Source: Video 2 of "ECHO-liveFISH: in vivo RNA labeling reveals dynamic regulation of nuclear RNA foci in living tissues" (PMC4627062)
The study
The authors deliver short probes that become fluorescent on pairing with a target RNA into living mouse and chick tissue by electroporation, and use them to image RNA concentrated in foci inside the nucleus.

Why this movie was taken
It is part of the basic description of labelled RNA foci in native brain tissue, with no drug mentioned. Probe D514-(U)22, which binds poly(A) RNA, was electroporated into the cerebellum of mouse pups (P7–9); acute slices about 300 µm thick were then kept at 37°C and filmed by confocal microscopy. Single greyscale panel: bright signal is probe bound to poly(A) RNA, and the bright spots are RNA foci in granule cell nuclei. One frame per minute, 0 to 39 min; no scale bar.

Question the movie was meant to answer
How do the position and brightness of individual poly(A) RNA foci behave over time in granule cells within living brain tissue?

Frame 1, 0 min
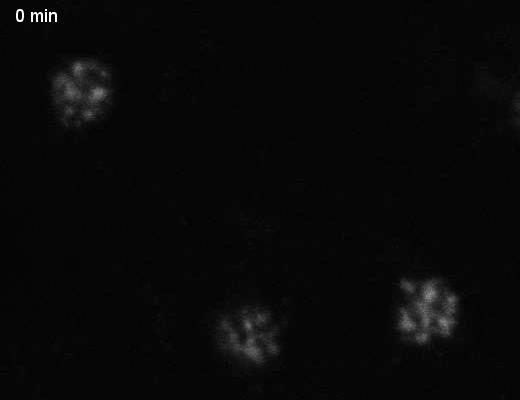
Granule neurons in the young mouse cerebellum are transcribing genes and polyadenylating the transcripts, and the probe shows where that poly(A) RNA collects in the nucleus. In other mammalian cells, poly(A) RNA concentrates in nuclear speckles: membrane-free bodies rich in splicing factors that lie between chromatin domains and continually exchange molecules with the nucleoplasm (PMC9221825). A body can therefore persist while its contents turn over. The movie tests whether these foci stay put, move, fuse or change brightness over 39 minutes in living tissue.

At the start, three nuclei, with a fourth at the edge of the field, hold poly(A) RNA in several uneven foci over a weaker nucleoplasmic signal. The foci are fairly separate in one nucleus and joined by bridges in the two lower ones, so they resemble a connected interchromatin compartment more than isolated droplets. The dark gaps between them are probably condensed chromatin or nucleoli, though no marker confirms this. The surrounding tissue looks empty, probably because only scattered cells took up probe or lie in this focal plane. Little signal rings the nuclei, which fits the thin cytoplasm of granule cells and the tendency of delivered oligonucleotides to gather in nuclei, so it does not show that cytoplasmic mRNA is absent. Brightness differences between cells may likewise reflect probe dose or depth.

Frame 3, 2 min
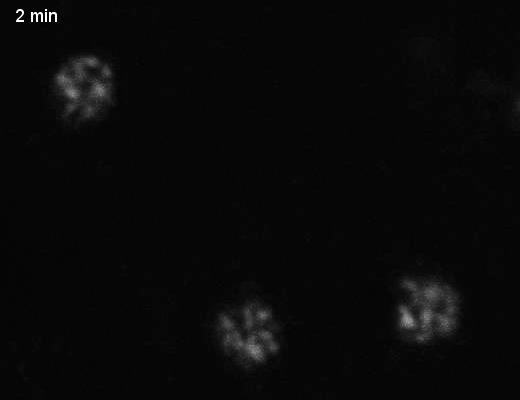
The granule neurons hold their poly(A) RNA in a stable arrangement over the first minute: each nucleus keeps the same foci in the same places, while signal falls in all three, by about a fifth in the middle one and less than a tenth in the others. This persistence fits bodies confined between chromatin domains, as speckles are in cultured cells, where most only jiggle locally over minutes.

By 2 min the pattern changes in all three nuclei at once. The middle nucleus gains about two thirds in signal and shows better separated foci, the upper one shows more foci along its rim, and in the right-hand one a focus at the left edge brightens while several others fade, with little change in its total. Separate cells are unlikely to reorganise their RNA in the same minute, so the slice probably shifted in depth or was refocused, revealing another level of each network. Main foci in the lower two nuclei remain recognisable, so the compartment itself probably persists. These brightness changes therefore cannot yet be read as RNA gain, loss or fusion.

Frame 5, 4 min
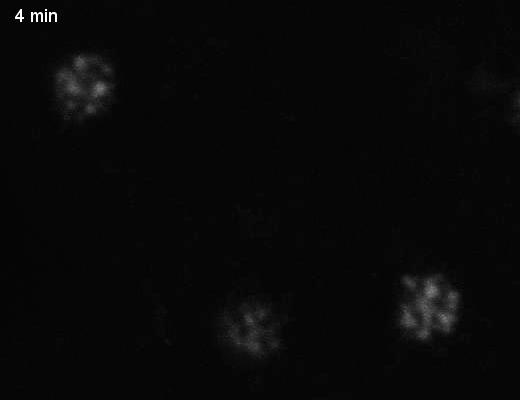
The granule neurons again keep their poly(A) RNA foci in place from one minute to the next: between 2 and 3 min each nucleus holds essentially the same pattern, with only mild dimming in the middle one.

At 4 min all three nuclei change together, largely reversing the step seen at 2 min. The middle nucleus loses much of its signal and contrast, the right-hand one loses its dominant left-edge focus while other foci sharpen, and the upper one shows fewer, rounder foci. A reversal shared by separate cells strengthens the case for a focal shift, probably back toward the earlier depth. Real RNA loss would not readily explain one nucleus fading while foci sharpen in its neighbour, and bleaching would not sharpen foci.

The nuclei barely move sideways, and several foci keep their relative positions, including the strong right-hand one in the upper nucleus. This fits a persistent three-dimensional network sampled at different levels, though small RNA exchanges would be hidden.

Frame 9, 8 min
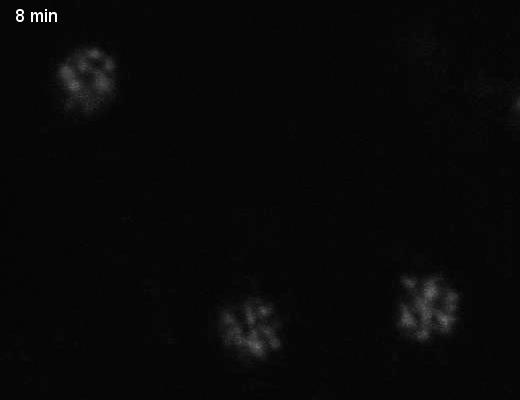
The granule neurons keep their poly(A) RNA in long-lived compartments. The right-hand nucleus is the clearest case: its branched set of foci at 8 min is nearly the one it held at 4 min, although its signal falls by about a sixth, with no obvious fusion, splitting or long-range movement. This fits speckle-like bodies held in place by surrounding chromatin while their RNA and proteins may still exchange, which steady positions cannot reveal.

At 5 min all three nuclei briefly step part of the way toward their 2–3 min patterns: the middle one brightens, the upper one regains rim foci and the left-edge focus of the right-hand one strengthens. All three step back by 6 min, so this flicker is probably another shared change in depth.

The step to 8 min is different. The upper nucleus shifts slightly upward, its lower foci blur away, its strong right-hand focus weakens and spreads, and a focus at the top stands out. The middle nucleus brightens and sharpens toward its 3 min pattern. The right-hand nucleus keeps its layout and only dims, so a uniform focal shift does not explain this step. Local tissue movement or tilt is more likely, though slight nuclear rotation or real remodelling in the upper nucleus cannot be excluded.

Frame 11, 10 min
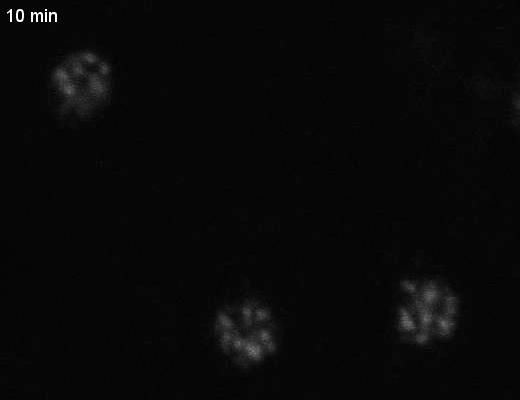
The granule neurons carry their poly(A) RNA foci along as whole sets while the nuclei shift slightly. All three nuclei move down together by about 7% of a nuclear diameter, and the upper and middle ones also drift left while the right-hand one does not. The upper nucleus moves most, yet its top focus, left pair and right-hand focus keep their spacing at nearly constant signal. If the foci roamed freely, that spacing should loosen, so they are probably held by the chromatin around them. A shared drift plus an uneven leftward movement means the slice is probably also deforming locally, which supports the tissue-movement reading of the 8 min change.

The middle nucleus changes most: it brightens by about a quarter, and by 10 min its upper elongated focus is shorter and rounder, the lower foci are better separated, and a dark central gap is clearer. Its overall arrangement survives, so a small tilt or depth change is likelier than bridges breaking, though local RNA redistribution remains possible. The right-hand nucleus keeps its foci, but its left-edge focus brightens as the one above it weakens slightly. That is the direction of the 2 min change, so depth explains it better than RNA accumulation.

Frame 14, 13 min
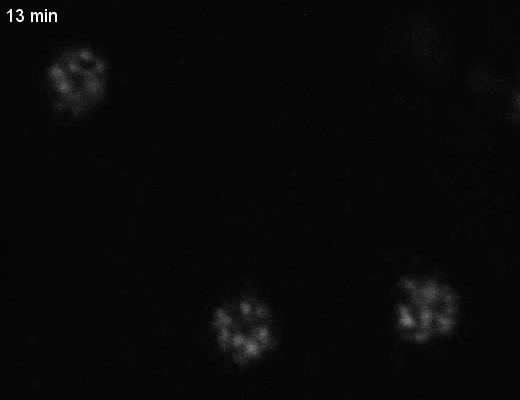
The granule neurons still keep their poly(A) RNA in the same compartments, and from 10 to 13 min these move mainly with the nuclei. The upper and middle nuclei go on slipping left, the upper one until 12 min or later, while the right-hand one hardly moves sideways. All three then move up together by about 6% of a nuclear diameter in the last minute, so whole-slice drift again adds to the local deformation.

Within this motion, individual foci change unevenly. In the middle nucleus the upper focus is round by 12 min and its right-hand neighbour fades by 13 min, while the bottom foci stay in place. In the right-hand nucleus the left-edge focus becomes dominant as the one above it fades, which brings back almost exactly the pattern this nucleus showed at 2 min. A pattern that recurs after eleven minutes is hard to explain by RNA flowing between foci, and no focus is seen travelling or fusing, so a change in depth or tilt is much likelier. The recurrence also shows that the foci at that level kept their places in the meantime, which favours confinement by surrounding chromatin, though it says nothing about how fast their RNA exchanges.

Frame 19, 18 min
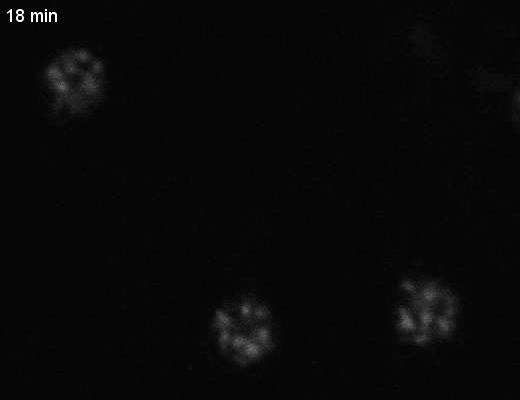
The granule neurons hold their poly(A) RNA foci in much the same arrangement at 18 min as at 13 min. The nuclei move little, and nearly every focus can be matched one to one: the ring of foci around the dark centre in the upper and middle nuclei, and the branched set in the right-hand one. No focus is seen to travel, fuse or divide.

The interval opens with one more joint step. At 14 min the left-edge focus of the right-hand nucleus loses roughly a third of its brightness while the focus above it recovers, the faded right-hand neighbour in the middle nucleus returns, and the right-hand focus of the upper nucleus sharpens. All three then move back toward their 13 min patterns by 18 min. A change shared by three cells and largely undone within four minutes again points to depth rather than RNA moving between foci.

Between such steps the layouts hardly change from one minute to the next. This fits foci confined by the surrounding chromatin, probably with RNA content near steady state, though balanced exchange would look the same. The lowest foci of the middle nucleus look slightly more joined, which is too small to count as fusion.

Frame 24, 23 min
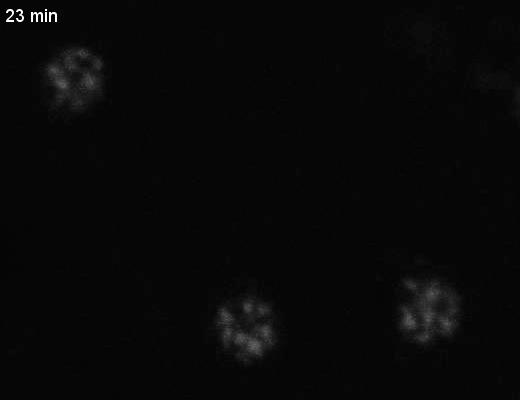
The granule neurons keep their poly(A) RNA in the same compartments, extending the fairly quiet stretch to ten minutes. Nearly every focus can still be matched in all three nuclei, and none visibly travels, divides or fuses as the nuclei shift slightly. Foci in separate droplets free to diffuse would probably have changed their spacing by now, so confinement by chromatin, or by a connected scaffold, remains the better reading.

Total signal falls by 7–9% in all three nuclei, and the nucleoplasm dims along with the foci. Bleaching explains such equal loss in separate cells more simply than synchronous RNA loss, though a slow fall in bound poly(A) RNA cannot be excluded. On top of this, the balance among foci shifts a little in all three nuclei at 22 min: the right-hand focus of the upper nucleus strengthens, its top foci look more joined, and a focus in the right-hand nucleus gains on the left-edge one. Because the three cells shift together, a slight depth change is likelier than remodelling.

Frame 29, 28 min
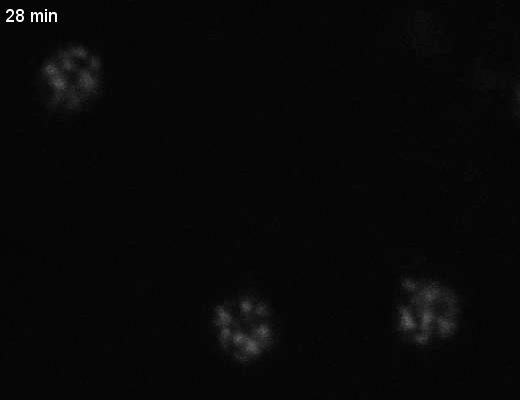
The granule neurons keep their poly(A) RNA in the same compartments, so the fairly quiet stretch now lasts about fifteen minutes. All three nuclei slip slightly left, and their foci go with them: the ring around the dark centre in the upper and middle nuclei and the branched set in the right-hand one can still be matched focus by focus. The spacing between main foci has varied by only about 1% of a nuclear diameter since 13 min. No focus travels on its own, fuses or disappears, as expected if chromatin or a connected scaffold confines them while individual RNAs may still exchange.

At 26 and 27 min the balance shifts briefly in all three nuclei: the base foci of the upper one, the right-hand neighbour at the top of the middle one and the upper focus of the right-hand one stand out, then recede by 28 min. The joint, reversible change points to depth, as does the clearer separation of the central and left-edge foci in the right-hand nucleus at 28 min, which need not be a bridge breaking.

Total signal falls by another 8–10% in each of the three nuclei. So even a loss probably reflects slow bleaching, although gradual RNA loss in all cells is not ruled out.

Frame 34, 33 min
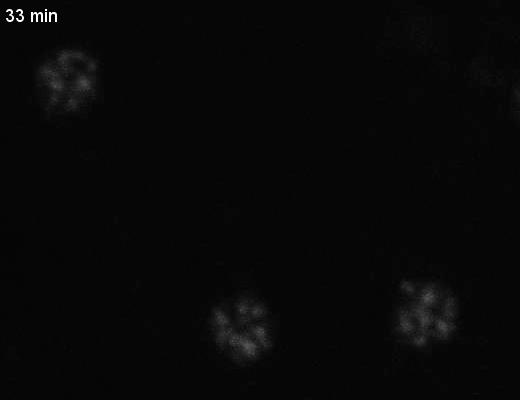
The granule neurons keep their overall poly(A) RNA layout, but the quiet stretch loosens after 31 min, when the balance among foci shifts in all three nuclei. In the right-hand nucleus the left-edge focus, prominent until 31 min, dims and spreads toward the central one around a small dark gap, while the focus above stands out more. In the middle nucleus the upper focus weakens until it matches its right-hand neighbour. The upper nucleus shows a more continuous arc along its top and a more distinct focus at its base.

These are not new patterns. At 33 min the upper nucleus closely matches its own layout at 7 min, the right-hand one its layout at 8 min and the middle one its layout at 10 min. Three cells returning together to earlier patterns, as they drift slightly left, point to the focal plane moving back toward a level imaged before. The foci at that level have therefore kept their places for more than twenty minutes, which is better evidence for confinement by chromatin or a connected scaffold than steadiness in any one stretch. Local RNA redistribution remains possible on a small scale, but no focus travels between sites, and the apparent joining in the right-hand nucleus does not establish fusion.

Signal falls by another 11–14% in each nucleus, continuing the even dimming.

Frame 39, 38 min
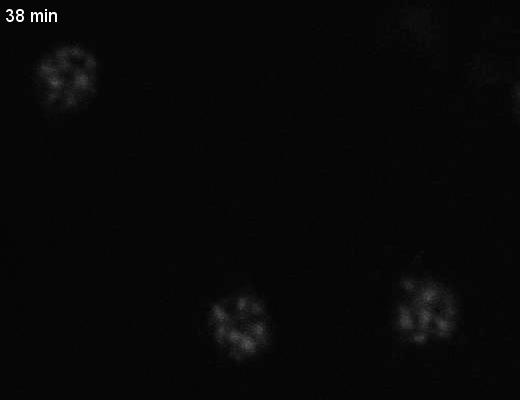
The granule neurons bring their poly(A) RNA back toward the apparent layout they had before the 31 min shift, which argues against a lasting rearrangement. The return is nearly complete in the lower two nuclei and partial in the upper one. In the right-hand nucleus, the left-edge focus that had spread toward the central one starts to look more compact within a minute or two. By 38 min a clear gap separates them. Fusion followed by fission at the same sites is possible, but a different depth of the same network is a simpler explanation.

In the middle nucleus, the upper focus again outshines its right-hand neighbour, while the bottom foci persist. The upper nucleus keeps its arc and paired foci, and its base focus is less distinct. Signal falls by another 5–8% in all three nuclei. All three slip slightly upward with their foci after 36 min.

Near the end of the movie, most foci have kept their neighbours, as expected if chromatin or a connected scaffold confines them. RNA exchange within them remains untested, and depth changes limit what brightness can show.

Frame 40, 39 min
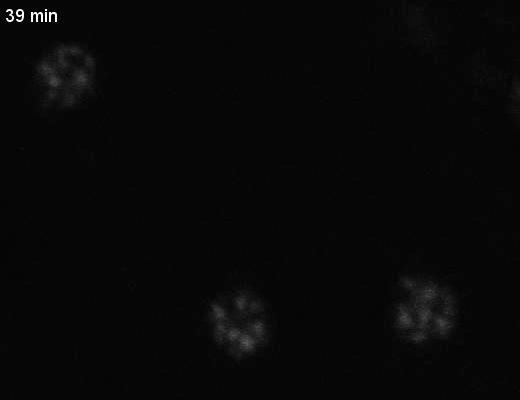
The granule neurons end the movie with their poly(A) RNA in the same compartments as a minute earlier. Foci can be matched in all three nuclei as these slip slightly left and up together. The lower foci of the middle nucleus look a little more separate, the lowest focus of the right-hand one is more diffuse, and the base of the upper one dims. These changes are within the earlier minute-to-minute variation, so they do not show splitting or RNA loss.

Over 39 minutes, no focus was seen to travel between sites, and no fusion or fission could be established. The layout changes came in step in all three cells through most of the movie, and earlier layouts reappeared more than twenty minutes later, as expected when depth changes sample one stable network. Poly(A) RNA therefore seems to occupy a persistent, locally confined network, probably speckle-like and held by chromatin or a connected scaffold.

From 13 min to the end each nucleus lost about 36% of its signal, foci and nucleoplasm alike. Granule nuclei filmed in the same way for U3 snoRNA, a different RNA, lost 32–37% over the same minutes. Bleaching, or probe loss common to both, therefore explains the decline better than falling poly(A) RNA, but it could mask modest gain or loss. Exchange within the foci would need photobleaching or single-RNA tracking, and their speckle identity a speckle marker.

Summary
Granule neurons transcribe and polyadenylate RNA, and in these nuclei the probe shows poly(A) RNA gathered in several uneven foci, partly joined by bridges. In other mammalian cells such RNA concentrates in nuclear speckles, which persist while their molecules exchange (PMC9221825). Something similar probably holds here, but no speckle marker confirms it.

At 2 and 4 min all three main nuclei changed together and then returned almost to their starting layouts, which points to focal shifts; a smaller joint flicker followed at 5 min. At 8 min the upper and middle nuclei changed while the right-hand one kept its layout, probably through local tilt, and by 13 min the right-hand one was back in its 2 min pattern. From 13 to 31 min nearly every focus stayed matchable, apart from brief joint changes such as those at 14 and 26–27 min. At 33 min all three nuclei returned to layouts last seen at 7–10 min, then largely reversed by 38 min, the upper one only in part. Signal fell by about 36% in each nucleus from 13 min on, probably by bleaching. The foci therefore behave like parts of a long-lived, confined network sampled at slightly different depths.

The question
The movie answers the question partly. For position the evidence is good: between 13 and 31 min the spacing of main foci varies by only about 1% of a nuclear diameter, and layouts recur closely after 23–26 minutes when the same level seems to return. No focus was seen travelling between sites, and no fusion or fission could be established. Small local movements and events outside the focal plane could be missed.

For brightness the answer is weaker. Individual foci fluctuate, but their balance changes in step in all three cells for most of the movie, so depth rather than RNA probably drives most of it. The slow fall is equal in the three nuclei, affects foci and nucleoplasm alike, and is matched by 32–37% in the U3 snoRNA movie, so it probably reflects bleaching or probe loss. Modest RNA gain or loss, and exchange within foci, cannot be separated from these effects.

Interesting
1. Poly(A) RNA surrounds a dark central gap in the upper and middle nuclei, clear at 18 and 28 min. The gap could be a nucleolus or a chromocentre, either of which might shape the network. In mouse granule neurons at P6, chromocentres lie near the nuclear lamina, nucleoli at an intermediate radius and splicing speckles in the interior (PMC12091228), which slightly favours a nucleolus for a central gap. The gap's persistence is fairly certain, its identity is not. A DNA dye and a nucleolar marker imaged with the probe would tell.

2. Each nucleus keeps its own layout: the right-hand one is more branched, the other two more ring-like from about 13 min. This could reflect differences in maturation or transcription, but orientation and depth explain it equally well. Three-dimensional stacks with stage markers and nascent RNA labelling would test it; confidence is low.

3. The upper nucleus ends displaced by nearly two fifths of its diameter and the middle one by about a quarter, while the right-hand one hardly moves. The displacement falls off steadily across the field, as smooth slice deformation would produce, though slow nuclear movement in immature neurons is possible. Membrane labelling and fixed landmarks would separate them; confidence is high for the displacement, low for its cause.

